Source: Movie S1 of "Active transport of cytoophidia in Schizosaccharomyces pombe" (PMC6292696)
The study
The authors film cytoophidia, micrometre-sized filamentous structures without membranes that contain the enzyme CTP synthase (CTPS), in living fission yeast (Schizosaccharomyces pombe). They track single cytoophidia in interphase cells and test whether the cytoskeleton and a motor protein affect their behaviour.

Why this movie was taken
It is the control, a cell treated with 1% DMSO only. CTPS is fused to YFP and expressed from its endogenous promoter, so the bright signal (shown in grey) reports CTPS; the bright rod is the cytoophidium. The cell outline is not marked. Single panel, one fixed focal plane, 32°C, under an agarose pad. Images were acquired about every 0.256 s for 5 min; the movie keeps fewer frames, about 2.56 s apart by the printed clock (0 to 299.52 s). Scale bar probably 2 µm, as in the matching figure; not stated for the movie.

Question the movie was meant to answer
How does a cytoplasmic cytoophidium behave over 5 min in a control cell, and what kind of motion, if any, does it show?

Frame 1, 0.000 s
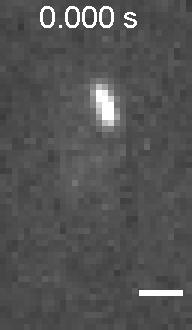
CTP synthase (CTPS) makes CTP, a building block for RNA, DNA and phospholipid synthesis, from UTP, using ATP and glutamine. In many organisms its tetramers stack into filaments, which bundle into cytoophidia without a membrane; other work suggests that this tunes enzyme activity or, in cultured human cells, protects the enzyme from turnover [PMC6579761]. Here the fission yeast cell has gathered much of its detectable CTPS-YFP into one compact, straight rod, roughly 2 µm long if the bar is 2 µm. Its apparent width is close to the blur of the microscope, so the true bundle may be thinner. Fluorescence this faint barely shows in one frame, but averaged over time it outlines a cell roughly 8-10 µm long and 3.5-4 µm wide, as expected for fission yeast. The rod lies nearly along the cell's long axis, off-centre toward one side and in the half nearer one tip. The brighter haze beside its inner end sits near mid-cell and is possibly unassembled CTPS; the nucleus cannot be identified.

A rod this large should diffuse slowly in crowded cytoplasm. It could be jostled passively, held by a tether, or carried along the cytoskeleton: in interphase fission yeast, microtubule bundles run along the cell's length, and actin cables serve as tracks for myosin V. This DMSO control sets the baseline for telling those apart. A single frame shows position and tilt only; whether the rod wanders, pivots or makes sustained directed runs must come from the frames ahead.

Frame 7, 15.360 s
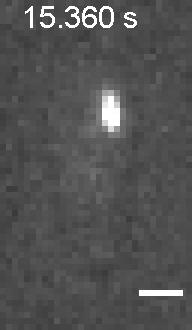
The cytoophidium is turning slowly with little net travel. Its long axis swings through roughly 10-15°, mostly in the second half of the interval, after barely changing tilt over the first few seconds. One end sweeps about half a micrometre while the other, nearer the haze, shifts less, so the rod's centre moves only about 0.4 µm. CTPS-YFP stays in one straight rod of similar length and brightness, so this is motion of an intact bundle, with no visible assembly or disassembly.

A free rod this size in water would be expected to lose its orientation within about a second, so crowded cytoplasm or a loose attachment is probably restraining it. Thermal jostling, active stirring of the cytoplasm or a gentle pull at one end could each produce this turn; one swing cannot separate them. The haze recurs in the same area, so it is probably real cellular fluorescence, perhaps diffuse CTPS.

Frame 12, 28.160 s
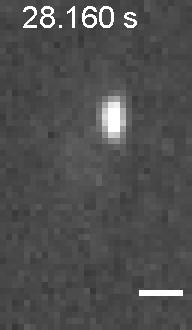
The cytoophidium has nearly stopped turning and instead creeps along its own long axis, toward the end nearer the haze. After hardly moving for the first few seconds, it shifts about 0.4 µm in small steps over the last 8-10 s, roughly 0.04 µm/s, with only a few degrees of further rotation. Both ends advance together and CTPS-YFP keeps its rod form and brightness, so the bundle is moving rather than growing at one end and shrinking at the other.

The end that shifted less earlier now moves too, which weakens the idea of a rigid anchor there, although a loose tether remains possible. A rod diffuses more easily lengthwise than sideways, so thermal or stirred motion could explain this creep. Known myosin V cargo runs in fission yeast, at about 1.2 µm/s [PMC3386988], are many times faster; slow pushing by a growing microtubule would fit the speed, but so would chance over so short a path.

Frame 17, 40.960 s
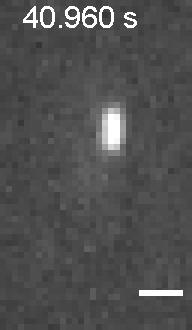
The cytoophidium keeps creeping along its own axis in the same direction, toward the end nearer the haze and so toward mid-cell. It covers about another 0.5 µm at roughly 0.04 µm/s, the pace of the previous creep, with almost no sideways movement and at most a few degrees of turn. The shift builds up gradually, with no abrupt run or clear reversal. CTPS-YFP stays in one rod of similar length and brightness, and both ends advance overall, so the intact bundle is still moving.

The rod has now gone close to 1 µm one way in about 20 s. Free diffusion over that distance would usually bring larger back-and-forth steps, so a slow bias seems more likely than before. Pushing by a growing microtubule or dragging by slowly moving cytoplasm or actin could supply it. The faint cell outline holds its position, so the rod is moving within the cell. A rigid anchor now looks unlikely.

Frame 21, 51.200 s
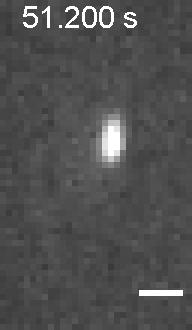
The cytoophidium continues its slow one-way creep along its own axis, so the bias now lasts about 30 s and covers roughly 1.4 µm. It adds about 0.5 µm here, at about 0.05 µm/s, in small uneven steps with no clear reversal and at most a few degrees of turn. Both ends advance by similar amounts and CTPS-YFP keeps its rod form, so the bundle is still moving intact.

Its leading end has drawn closer to the haze near mid-cell, and the cell outline stays in place, so the rod is moving through the cytoplasm. Microtubules in fission yeast grow at about this speed, near 0.06 µm/s [PMC4154295], so a push from one remains plausible but unseen. Myosin V cargo there runs over twenty times faster, about 1.2 µm/s [PMC3386988], so steady carriage by that motor fits less well unless it is intermittent or slowed by drag. Actin cables themselves flow from the cell tips toward the middle [PMC2605553], the direction of this creep, so a slow drag by them is another possibility.

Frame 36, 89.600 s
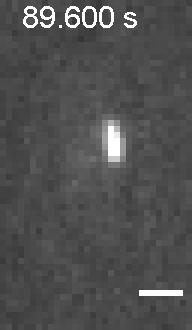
The cytoophidium's one-way creep has stalled, and the rod now mostly pivots about its own middle. It gains only another 0.25 µm in the first 10-15 s and then loses part of it, so its centre ends about 0.1 µm from where it began, whereas the earlier pace would have carried it 1.5-2 µm in these 38 s. Its long axis swings roughly 15°, from leaning one way, through upright, to leaning slightly the other way. CTPS-YFP stays in one straight rod, so the bundle appears intact; the slight change in apparent length is too small to read as disassembly.

The creep was therefore an episode, not continuous transport. A microtubule that stopped pushing or began to shrink would fit, as would the rod meeting an obstacle such as the nucleus, since it has stopped close to mid-cell, but none of these is visible. A confined rod wandering by chance also remains possible. The slow turning probably means that the rod is hemmed in or loosely held, and not rigidly bound along its length.

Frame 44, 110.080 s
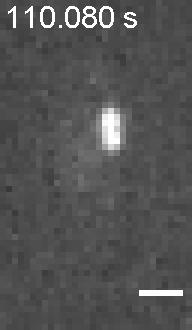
The cytoophidium is moving along its own axis again, now away from the haze and so apparently back along the path of its earlier creep. Its centre travels about 0.5 µm in two small steps: roughly 0.3 µm by about 100 s, then several seconds of near-rest, then another pixel or so at the end. Its long axis turns only a few degrees, ending nearly upright. CTPS-YFP keeps its rod form, both ends shift together, and the haze stays roughly behind, so the intact bundle is moving through the cytoplasm.

An apparent reversal with pauses fits a rod wandering back and forth in crowded cytoplasm, where lengthwise motion meets less drag than sideways motion. It weakens the case for steady one-way transport and for the rod being permanently trapped at the stall point. A push from an oppositely growing microtubule, or brief pulls along actin, could still produce it; two steps near the pixel limit cannot decide.

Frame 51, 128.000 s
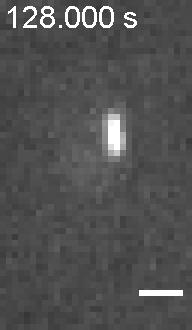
The cytoophidium has nearly stopped retreating from the haze and now jiggles in place, mostly along its own axis. Its centre edges only about 0.1 µm further away, then comes back about 0.35 µm past its starting point by about 118 s. It rests for some 5 s and then makes an out-and-back movement of about 0.2-0.25 µm. These steps nearly cancel, leaving it only about 0.25 µm from where it began, while its tilt wavers by a few degrees. CTPS-YFP stays in one rod of similar length and brightness, so the bundle remains intact.

Back-and-forth steps that do not add up are what thermal or metabolically stirred jostling would produce in a rod hemmed in by crowded cytoplasm or held on a loose tether. Nothing here calls for a motor or a pushing microtubule, although each step is small and 18 s is short. The movie so far therefore shows a slow directional episode between stretches of local wandering, and whether that episode was driven or chance remains open.

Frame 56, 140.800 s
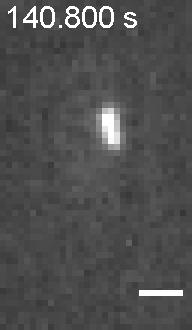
The cytoophidium first holds its place, then makes one small step that combines sliding and turning. For about 8 s it wavers by less than a pixel and stays nearly upright. Between about 136 and 138 s its centre shifts roughly 0.3 µm, mainly lengthwise and away from the haze, and the end farther from the haze swings sideways, tilting the rod by about 10°. It largely keeps this position and tilt afterwards, moving at most a fraction of a pixel further. CTPS-YFP remains in one rod of similar length and brightness, so the bundle moves intact.

A pause broken by a step fits a rod that rattles within a crowded pocket and occasionally shifts into new space; a brief tug at one end by an actin-based motor could look the same. Its speed within the step is unresolved at 2.56 s spacing, and no sustained run follows. Together with the earlier retreat, the rod has probably retraced about 1 µm of its initial creep, in irregular steps that look more like wandering than steady transport.

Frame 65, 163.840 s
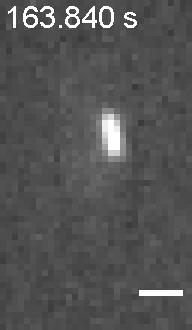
The cytoophidium mostly rattles in place, then slips back along its own axis toward the haze. For about 13 s its centre hardly moves while its tilt rocks by roughly 5-10°, first leaning more, then less. Between about 154 and 159 s both ends shift by about 0.4 µm, most of it within 2.5 s, and the rod leans again; it then holds that position to the end of the interval. CTPS-YFP stays in one straight rod of similar length and brightness, so the intact bundle moved.

This step undoes most of the previous one, so neither now looks like the start of a directed run. Rocking about a nearly fixed centre, with occasional small slips either way, is what jostling in a crowded pocket or on a loose tether would produce. A weak, intermittent tug along actin remains possible, but nothing here requires it. The long early creep is still the only stretch that suggests a sustained bias.

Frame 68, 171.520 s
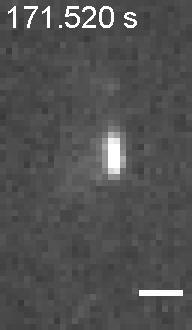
The cytoophidium slides along its own axis toward the haze, its fastest sustained movement so far. It barely shifts in the first 2.5 s, then both ends advance in two successive steps. The centre travels about 0.9 µm in all, mostly over the last 5 s at about 0.15 µm/s, while the rod straightens by roughly 10°. CTPS-YFP keeps its rod form and similar length, so the bundle moves intact. The cell outline stays in place, so the whole cell has not drifted.

The slide carries the rod about half a micrometre beyond its earlier stall point, so that point was not a permanent barrier; the rod moves back and forth along a lengthwise path. At about three times the early creep's pace, this slide is faster than typical microtubule growth in fission yeast but still far slower than typical myosin V runs. A brief, drag-limited pull along actin is plausible, but two same-way steps could also be chance wandering. The early creep is no longer the only hint of directed motion.

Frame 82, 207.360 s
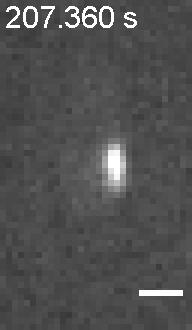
The cytoophidium's faster slide toward the haze has ended, and the rod now stays nearly in place for about 30 s. Until about 202 s its centre wavers by roughly a pixel or less, with a slight advance by 184 s that is partly undone by 194 s, while its tilt rocks a few degrees around upright. It then steps about 0.3-0.4 µm along its own axis toward the haze by 207 s, ending with a slight lean. The CTPS-YFP core looks softer in this last frame, more likely from a small shift in focus or motion during the exposure than from disassembly.

The earlier slide was therefore a burst lasting a few seconds, and any pull or push behind it did not persist. Long rests broken by short lengthwise steps suit a rod jostled within crowded cytoplasm. The last two clear steps share a direction, so a weak bias, perhaps from intermittent actin pulling or cytoplasmic flow, remains possible.

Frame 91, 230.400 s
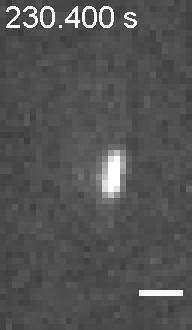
The cytoophidium shuttles along its own axis and then slides the other way while tilting. It slips about 0.2 µm further in its previous direction by 210 s, backs up roughly 0.4 µm by 223 s, then reverses and slides about 0.6 µm by 230 s. Most of that slide falls in the last 5 s, at roughly 0.08 µm/s, and the rod swings by about 10° to lean opposite to its starting tilt. The net shift is only about 0.4 µm. The CTPS-YFP core, soft until about 210 s, is bright and compact again with similar length, which supports the earlier reading of defocus or motion blur over disassembly.

Backing up before moving on weakens the weak bias suggested by the last two steps and fits a rod jostled in crowded cytoplasm. The final slide, intermediate in pace between the early creep and the faster slide near 170 s, could still reflect a brief pull along actin. The rod now lies alongside the haze, close to mid-cell, so the haze is a poorer landmark for direction.

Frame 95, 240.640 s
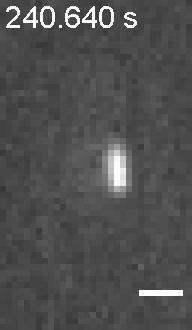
The cytoophidium does not continue its last slide; it rocks almost in place, mainly by swinging one end. After leaning at 230 s it comes nearly upright by 233 s, leans back by about 235 s, then swings past upright to a slight opposite tilt by 241 s, a net turn of roughly 10-15°. The end nearer the far cell tip moves sideways about 0.4 µm while the other barely shifts sideways, so the centre ends only about 0.3 µm away.

The return swing at 235 s is what thermal or metabolically stirred jostling would produce, and the slide just before probably was a short burst, whether a brief actin-based pull or chance. Unequal end motion could mean that one end is more hemmed in, but the more mobile end has varied, so a fixed tether is not implied. The CTPS-YFP core dims slightly in the last two frames with little change in length, more likely from a focus shift than from disassembly.

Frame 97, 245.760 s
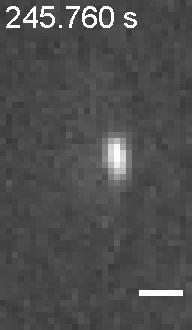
The cytoophidium has resumed sliding along its own axis, led by the end that hardly moved sideways during the last swing. Its centre travels about 0.5 µm in two same-way steps: less than a pixel by 243 s, then roughly 0.3-0.4 µm by 246 s. It keeps nearly the same slight tilt, so this is mostly lengthwise motion. Averaging about 0.1 µm/s, it falls between the slow early creep and the faster slide near 170 s.

Another short burst after a spell of rocking fits a rod that slips lengthwise when its crowded surroundings give way; a brief, drag-limited pull along actin remains possible, and two steps cannot separate them. The CTPS-YFP core looks about a pixel shorter, fading mainly at the trailing end. That end has probably dipped slightly out of focus; loss of CTPS from it cannot be excluded, but would need to persist to count as disassembly. The haze is too indistinct here to serve as a landmark.

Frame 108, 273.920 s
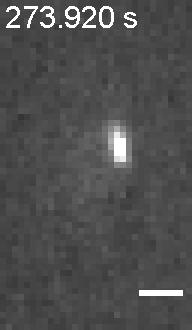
The cytoophidium does not keep up its last slide. It backs up about 0.3 µm along its own axis by 253-256 s, then moves roughly 0.45 µm in the original direction by 261 s. It lingers there, rocking by perhaps 15-20°, and then steps about 0.4 µm in the last 2.5 s, roughly 0.16 µm/s, for a net shift of about 0.5 µm. Pauses and reversals again suit a rod jostled in crowded cytoplasm, although repeated net gains in one direction since about 240 s, ending in a quick step, leave room for a weak, intermittent pull or push.

The CTPS-YFP core regains its length by 251-256 s, so the earlier shortening was not disassembly, but it is also at its dimmest then while the total signal holds, as expected for a rod slightly out of focus. From about 259 s it looks a pixel or two shorter again but brighter, with a faint, broad tail at the trailing end around 264 s. The rod is probably tilting out of the focal plane, which packs the same CTPS into a shorter projection; compaction of the bundle is possible but less likely. If so, the rod turns in three dimensions, and this single plane underestimates its motion.

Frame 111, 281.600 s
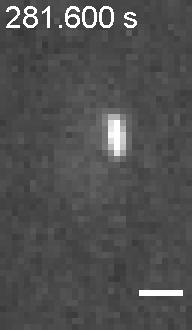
The cytoophidium takes two more short lengthwise steps in the same direction, separated by a brief rest. Its centre shifts about 0.25 µm by 276 s, holds through 279 s, then moves another 0.2 µm or so, partly sideways, by 282 s. The net shift is nearly 0.5 µm, with the same end leading as in the slide near 246 s. The rod straightens and leans slightly the other way, then leans back, a rocking of roughly 10-15°.

This adds to the repeated same-way gains since about 240 s, so a weak bias remains possible. However, steps separated by a rest look no different from a rod slipping through crowded cytoplasm, and no sustained run shows motor carriage.

The CTPS-YFP core looks up to a pixel longer again and slightly less intense by 282 s. If real, this favours the earlier reading that the rod had tilted out of the focal plane and is now lying flatter, over lasting compaction or CTPS loss.

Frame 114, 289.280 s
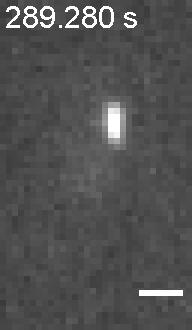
The cytoophidium is sliding lengthwise again, with the same end leading as in the slide near 246 s. Its centre travels about 0.5 µm without a visible reversal: fractions of a pixel by 284 s and 287 s, then about one pixel in the last 2.5 s, for an average near 0.07 µm/s. The rod rocks only about 5-10°, ending nearly upright, and the faint haze now lies behind the trailing end.

Together with earlier gains, the rod has advanced roughly 2 µm since about 240 s despite pauses and a back-step. That net pace resembles the early creep, so a weak lengthwise bias deserves more weight than I gave it. Intermittent, drag-limited pulling along actin or a slow microtubule push could supply it, but a random walk confined to a lengthwise path can also produce such stretches.

The CTPS-YFP core again looks shorter but more intense at 289 s. Repeated changes both ways favour out-of-plane tilting over CTPS loss.

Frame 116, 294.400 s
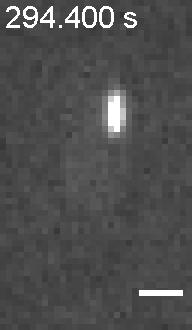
The cytoophidium makes one more lengthwise slide with the same end leading, then stops. Its centre moves about 0.4 µm by 292 s, and both ends shift together. The average of roughly 0.15 µm/s matches the fastest slide, near 170 s. By 294 s it has barely moved further and its tilt has wavered by only a few degrees. The haze stays behind the trailing end, so the rod is probably moving through the cytoplasm, not drifting with the cell.

The rod has now gained roughly 2.5 µm since about 240 s, by steps, pauses and an early back-step. The accumulating gains modestly strengthen the case for a lengthwise bias. A step that halts at once would fit a brief, drag-limited actin pull, or a rod slipping through a local gap in crowded cytoplasm; without labelled tracks, neither can be chosen.

The CTPS-YFP core is about a pixel longer again and still bright, which once more argues against disassembly.

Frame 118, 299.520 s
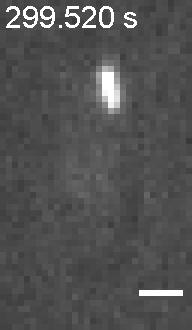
The cytoophidium had only paused at 294 s. It now makes its fastest move of the movie, sliding about 1.1 µm lengthwise, away from the haze and with the same end leading, so that this end comes within about 1 µm of the near cell tip. The first 2.5 s bring almost 0.4 µm and the last 2.5 s about 0.8 µm, roughly 0.3 µm/s, while the rod tilts by about 10°. Both ends advance and the haze stays behind, so the intact CTPS bundle is moving through the cytoplasm.

The usual steps here are about 0.1 µm, so this jump is hard to credit to the same jostling alone, and it strengthens the case for bursts of active transport. It outpaces typical microtubule growth in fission yeast, about 0.06 µm/s [PMC4154295], but averages only about a quarter of the 1.2 µm/s of Myo52 cargo running toward cell tips [PMC3386988]. Actin cables themselves flow from tips toward the cell centre [PMC2605553], the wrong direction for riding passively on a cable from this tip. A drag-limited or brief tip-directed pull along actin is therefore my leading guess. Local cytoplasmic flow could also do it.

Over 5 min, this control rod rocks, pauses and reverses between directional episodes. Tracks are unlabelled, so disrupting actin, microtubules or the motor must identify the driver.

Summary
This fission yeast cell keeps much of its detectable CTP synthase, the enzyme that makes CTP, in one straight cytoophidium about 2 µm long, lying nearly along the cell's long axis and off-centre toward one side. Other work links such filaments to control of enzyme activity or stability. Over 5 min the bundle stays in one piece, with no lasting growth, splitting or loss.

It turned about 10-15° by 15 s, then crept lengthwise from near one tip toward mid-cell at about 0.04-0.05 µm/s until about 51 s. It then stalled and pivoted until about 95 s. From 97 to 164 s it made small back-and-forth steps, and it slid faster near 170 s (about 0.15 µm/s). More pauses and reversals followed. From about 240 s it travelled about 3.7 µm the other way, without reversing after 271 s, and ended with a jump of roughly 0.8 µm in 2.5 s toward the near tip. It finished only about 0.8 µm from its starting point. The cell outline stayed still, so this is motion inside the cell. Crowded cytoplasm probably restrains the rod, with jostling and probably intermittent pulling moving it.

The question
Largely answered for how it moves, not for what drives it. The control cytoophidium is mobile and its motion is irregular: rests and rocking, small reversing steps, and directional episodes, mostly along its own axis. The clearest episodes run from about 18 to 51 s, near 170 s and from about 240 to 299.5 s. Local wandering dominates from about 110 to 164 s and 172 to 202 s. Successive lengthwise steps tend to repeat their direction, and steps of the same sizes with random directions rarely (under 1%) give runs as long as the last one, even without the final jump. This favours active transport over free wandering, though local flow is not excluded.

Tracks are unlabelled here. The companion movies, one cell each, point to actin: with microtubules disrupted a cytoophidium still ranged about 5 µm lengthwise, but with actin disrupted or the myosin V Myo52 deleted the ranges were only about 0.7 and 1.1 µm, against 3.9 µm here. Many full-rate tracks are needed, because single cells vary.

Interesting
The rod ranged about 3.9 µm lengthwise but only about 0.6 µm sideways, and its tilt stayed within about 30°. It may follow a track or be channelled by the cortex, nucleus or other organelles. I am fairly sure of the pattern, not the cause. Imaging outline, nucleus and actin together, and comparing drag-based simulations, would test this.

Its speeds range from a 0.04 µm/s creep toward mid-cell to a final 0.3 µm/s step toward the tip. In other work Myo52 cargo runs toward tips at about 1.2 µm/s [PMC3386988] and actin cables flow from tips toward the centre [PMC2605553], so the two directions could have different actin-based drivers. Confidence is low; run-speed analysis by direction, with cables labelled, could distinguish them.

The CTPS-YFP core dimmed near 238-256 s, then shortened and brightened repeatedly before recovering length. Out-of-plane tilting is likely, with reversible compaction less so; clipped brightness limits confidence. Fast three-dimensional imaging with unsaturated total intensity would separate these.

